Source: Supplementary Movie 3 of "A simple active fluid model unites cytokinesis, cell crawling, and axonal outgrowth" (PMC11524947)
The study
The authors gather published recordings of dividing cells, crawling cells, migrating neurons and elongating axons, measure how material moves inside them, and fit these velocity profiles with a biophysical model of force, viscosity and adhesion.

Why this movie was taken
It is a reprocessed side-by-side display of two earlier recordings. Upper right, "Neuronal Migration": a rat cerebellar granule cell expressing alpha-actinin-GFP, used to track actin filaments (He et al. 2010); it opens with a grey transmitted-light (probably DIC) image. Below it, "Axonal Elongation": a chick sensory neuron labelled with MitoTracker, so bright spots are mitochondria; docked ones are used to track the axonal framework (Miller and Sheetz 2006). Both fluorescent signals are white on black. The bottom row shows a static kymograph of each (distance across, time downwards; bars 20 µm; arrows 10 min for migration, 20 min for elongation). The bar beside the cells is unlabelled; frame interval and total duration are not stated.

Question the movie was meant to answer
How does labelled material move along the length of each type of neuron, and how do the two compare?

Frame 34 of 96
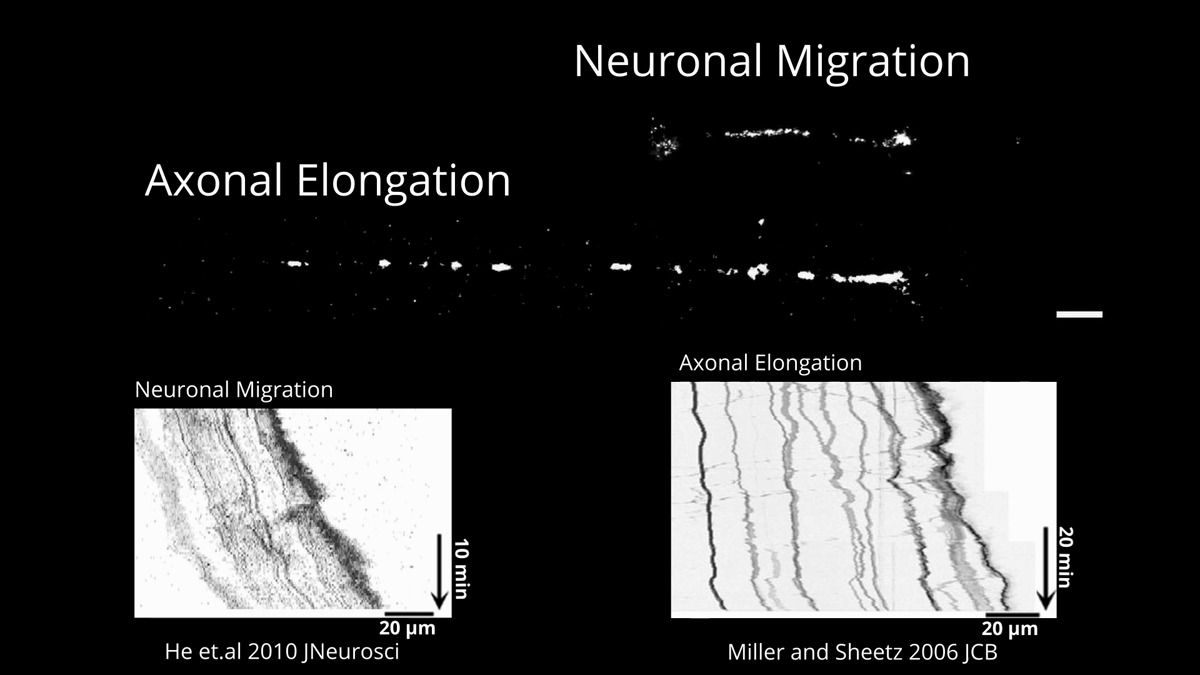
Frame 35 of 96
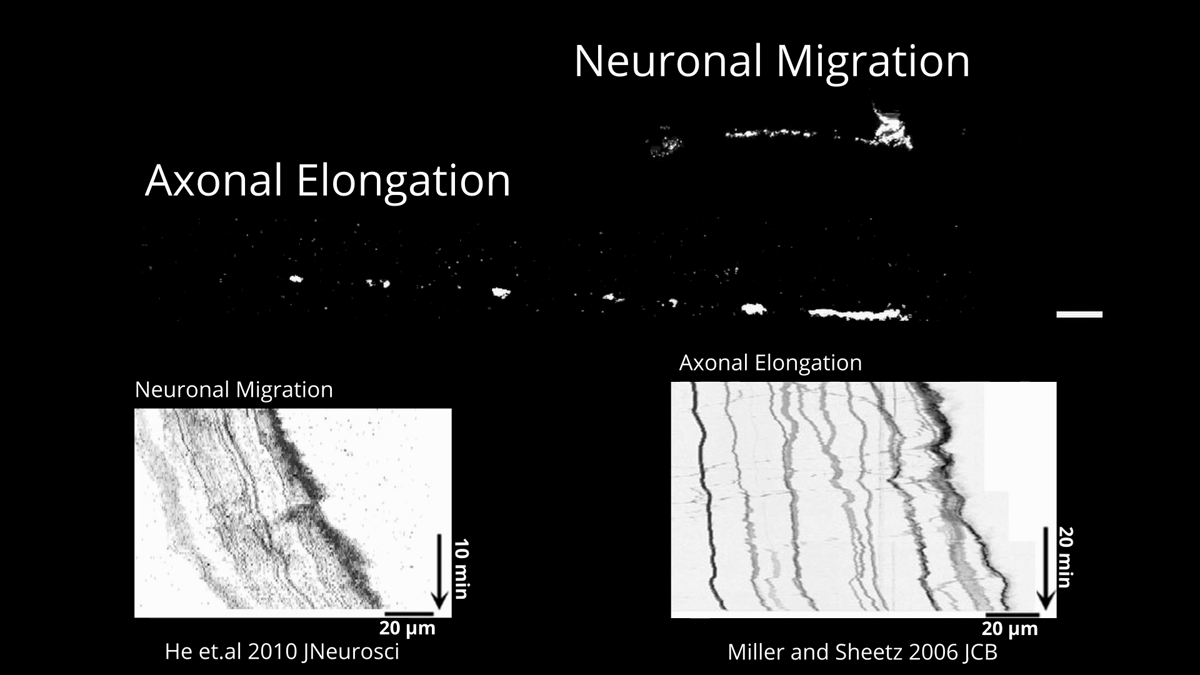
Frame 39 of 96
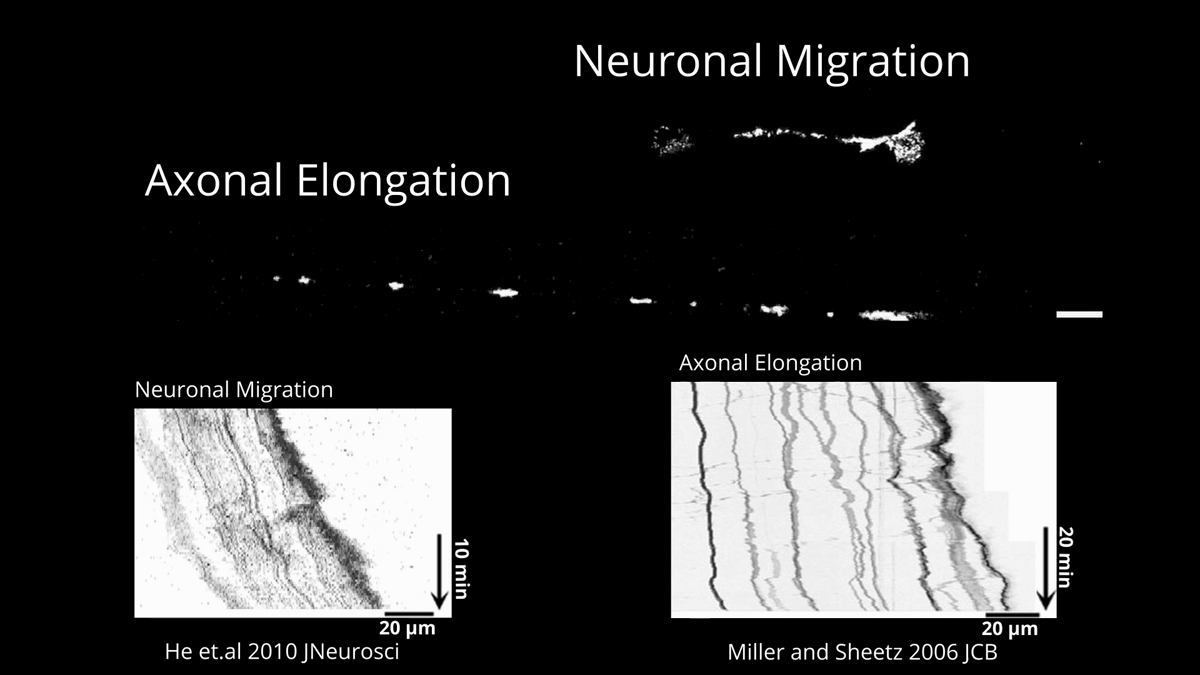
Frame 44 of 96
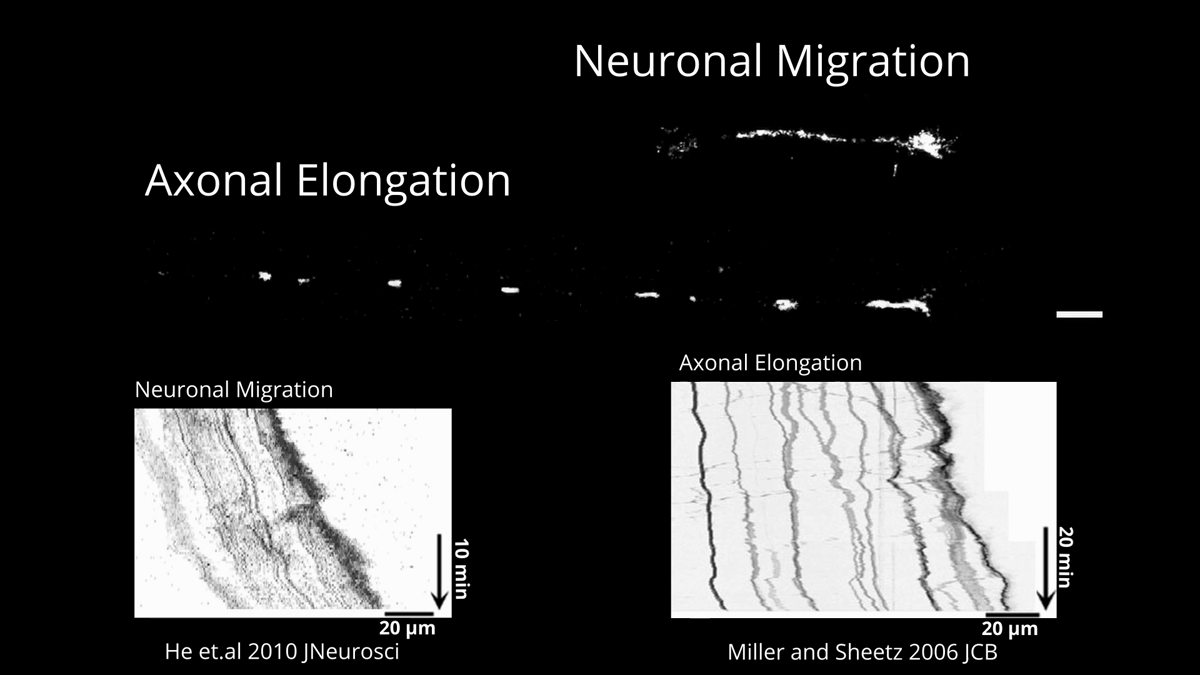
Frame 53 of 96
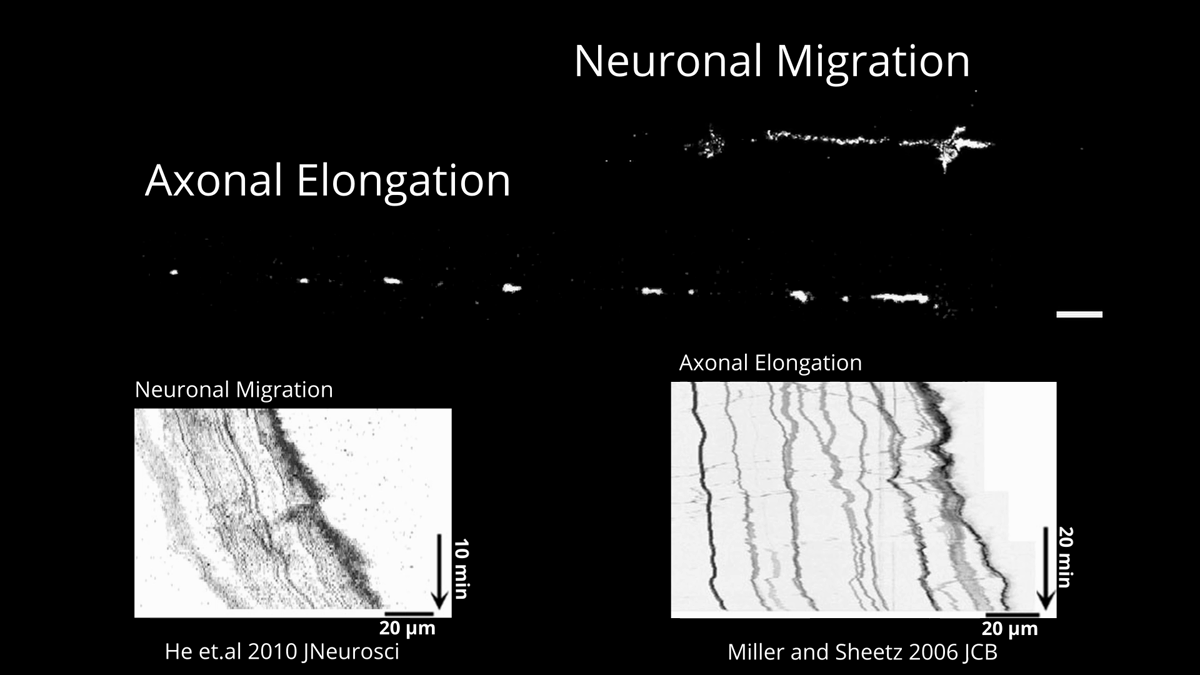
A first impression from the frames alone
The shaft swings sideways almost as a straight rod, although shaft adhesion is assumed to hold it. Seen: between frames 34 and 35 the mitochondrial row goes from nearly level to a tilted, almost straight line. Sideways displacement grows steadily toward the tip. The tilt lasts to about frame 55 and is gone by 57. An off-axon speck is in the same place in 34 and 36, and a second speck that lay on one side of the distal shaft lies on the other side afterwards. Inference: much of the shaft had little lateral grip and was taut enough to stay straight, so it pivoted near its proximal part in about one frame. This conflicts with the simplest reading of the displacement gradient, in which adhesion along the shaft damps proximal movement. Internal viscosity, a few proximal anchors, or adhesion that slides sideways but drags lengthwise would also fit. Caveat: if the specks are fixed to the camera, a stage shift or an edited alignment could contribute, but a stage translation alone would not tilt the row.

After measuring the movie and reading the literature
Growing axon jumps sideways while staying nearly straight
In one reused movie of one growing chick nerve fibre, the whole visible shaft jumps sideways between two frames and stays nearly straight, so at that moment its sideways hold on the dish was too weak or too sparse to stop it; what caused the jump was not tested.

What could not be tested comes first: this is one axon in one movie, with no phase images, beads or adhesion label, the two other movies contain no axon, and the original 2006 paper could not be found. The cause is therefore inferred.

What is seen is solid. Between frames 34 and 36 all 6 tracked landmarks moved sideways, from 18 px at the most proximal to 42 px at the distal shaft, in near proportion to distance (r 0.995 without the clipped terminal cluster). Most happened in one frame step, roughly 40 s by my matching to the kymograph. Two background specks stayed within about 1.5 px, where a moving picture would have carried them about 41 px. Editing rotation is excluded on this test and a stage shift cannot produce the tilt, although it could add to the shared 18 px if the specks belong to the camera.

It was the only one of 52 frame steps with a tilt change above 20 px; 7 of 52 exceeded 8 px, one of them at a crop change. Four smaller episodes were also linear along the shaft, but only 2 of 4 have a speck check.

Several measurements narrow the first reading. The pivot of the main swing lies outside the field. The tilt waxed and waned, and the return at 57 is partly processing. The row was not always straight: it was bent at 23-25 and relaxed at 26 by most in mid-shaft (12 px at m4), which looks like a hold on the shaft letting go. So the shaft was not simply free between its ends.

My account is a taut shaft with few or breakable sideways holds, re-aimed when the growth cone changed its own hold. A trail from the tip points towards the later position, and distal mitochondria recoil briefly. But a similar trail in frame 23 was not followed by a large swing, and a knock or flow is not excluded.

This weakens uniform adhesion that grips equally in all directions, for this axon at those moments. It does not contradict adhesion in general: the group's earlier model sets friction to zero where an axon is unattached. The axial gradient was clear in 36-56 only loosely and disorderly in 57-75, so a difference between sideways and lengthwise grip is not shown.

Figs 2 and 7 and the text passages do not report the swing; a kymograph hides it. The nearest paper opened, PMC5478281, already shows taut axons shifting sideways quickly. I call this a real, ordinary new case, useful mainly as a caution.

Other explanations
1. Stage shift or crop alone: gives equal displacement at all landmarks (tested); observed 18 to 42 px. Excluded for the tilt. It can still contribute to the common 18 px only if the specks are camera-fixed (about 0.1).
2. Image rotation in editing: predicts about 41 px at the specks, about 1 px observed; noise window edges stay level. About 0.03 for 34-36. For 56-57 processing very likely contributes.
3. Knock or fluid flow moving a loosely held axon: not tested; also needs weak sideways hold. About 0.15. For it: the move is abrupt and includes m1. Against: later back-and-forth swings with a pivot near m1 and the trail.
4. Few anchors outside the field and a bare shaft in view: cannot be separated from the best explanation; the bend at 23-25 argues for at least one hold in view.
5. Grip that drags lengthwise and slides sideways: neither excluded nor shown; about 0.08.

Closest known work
Nearest: PMC5478281 (opened in passages): cultured olfactory axons straighten under raised tension, and an axon junction shows fast lateral equilibration after a perturbation; it cites earlier work on fast shifts of weakly attached branch points. Same: taut shafts that move sideways quickly. Left as new here: only one unbranched-looking shaft in which whole-row swings can be measured while forward motion is also tracked.
PMC2975647 (opened): towing model sets friction to zero where the axon is unattached. Same: patchy adhesion already allowed. Differs: lengthwise only.
PMC4584967 (opened): review; neurites under rest tension, needles displaced perpendicular to the neurite; Bray 1979 cited for growth-cone pull. Differs: no spontaneous swing in passages read.
PMC4624864 (opened): growth-cone stress peaks last tens of seconds (decay about 38 s). Differs: no shaft swing in passages read.
PMC5544698 (opened): speckle movies rotated and tightly cropped before kymographs; no sideways motion in matched passages.
PMC6275320 (opened): review of axon as active fluid; no sideways swing in passages read.

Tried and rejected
Two automated line fits failed (wrong rows; contaminated by label, bar and specks) and were replaced by landmark tracking. m4, m3 and cluster identities are uncertain lengthwise in some frames; axial slopes for 10-33 were erratic (-0.52 to 3.1 px per frame) and not used. The angle between the two specks was too insensitive to test rotation; the rigid-field prediction was used. An uneven lower noise edge in 35-36 hinted at image rotation, but pooled frames had level edges. The lower speck sits about 7-9 px further left after frame 38, and its identity across the threshold change at 39 is not certain. Coverslip versus camera origin of the specks remains undecided.

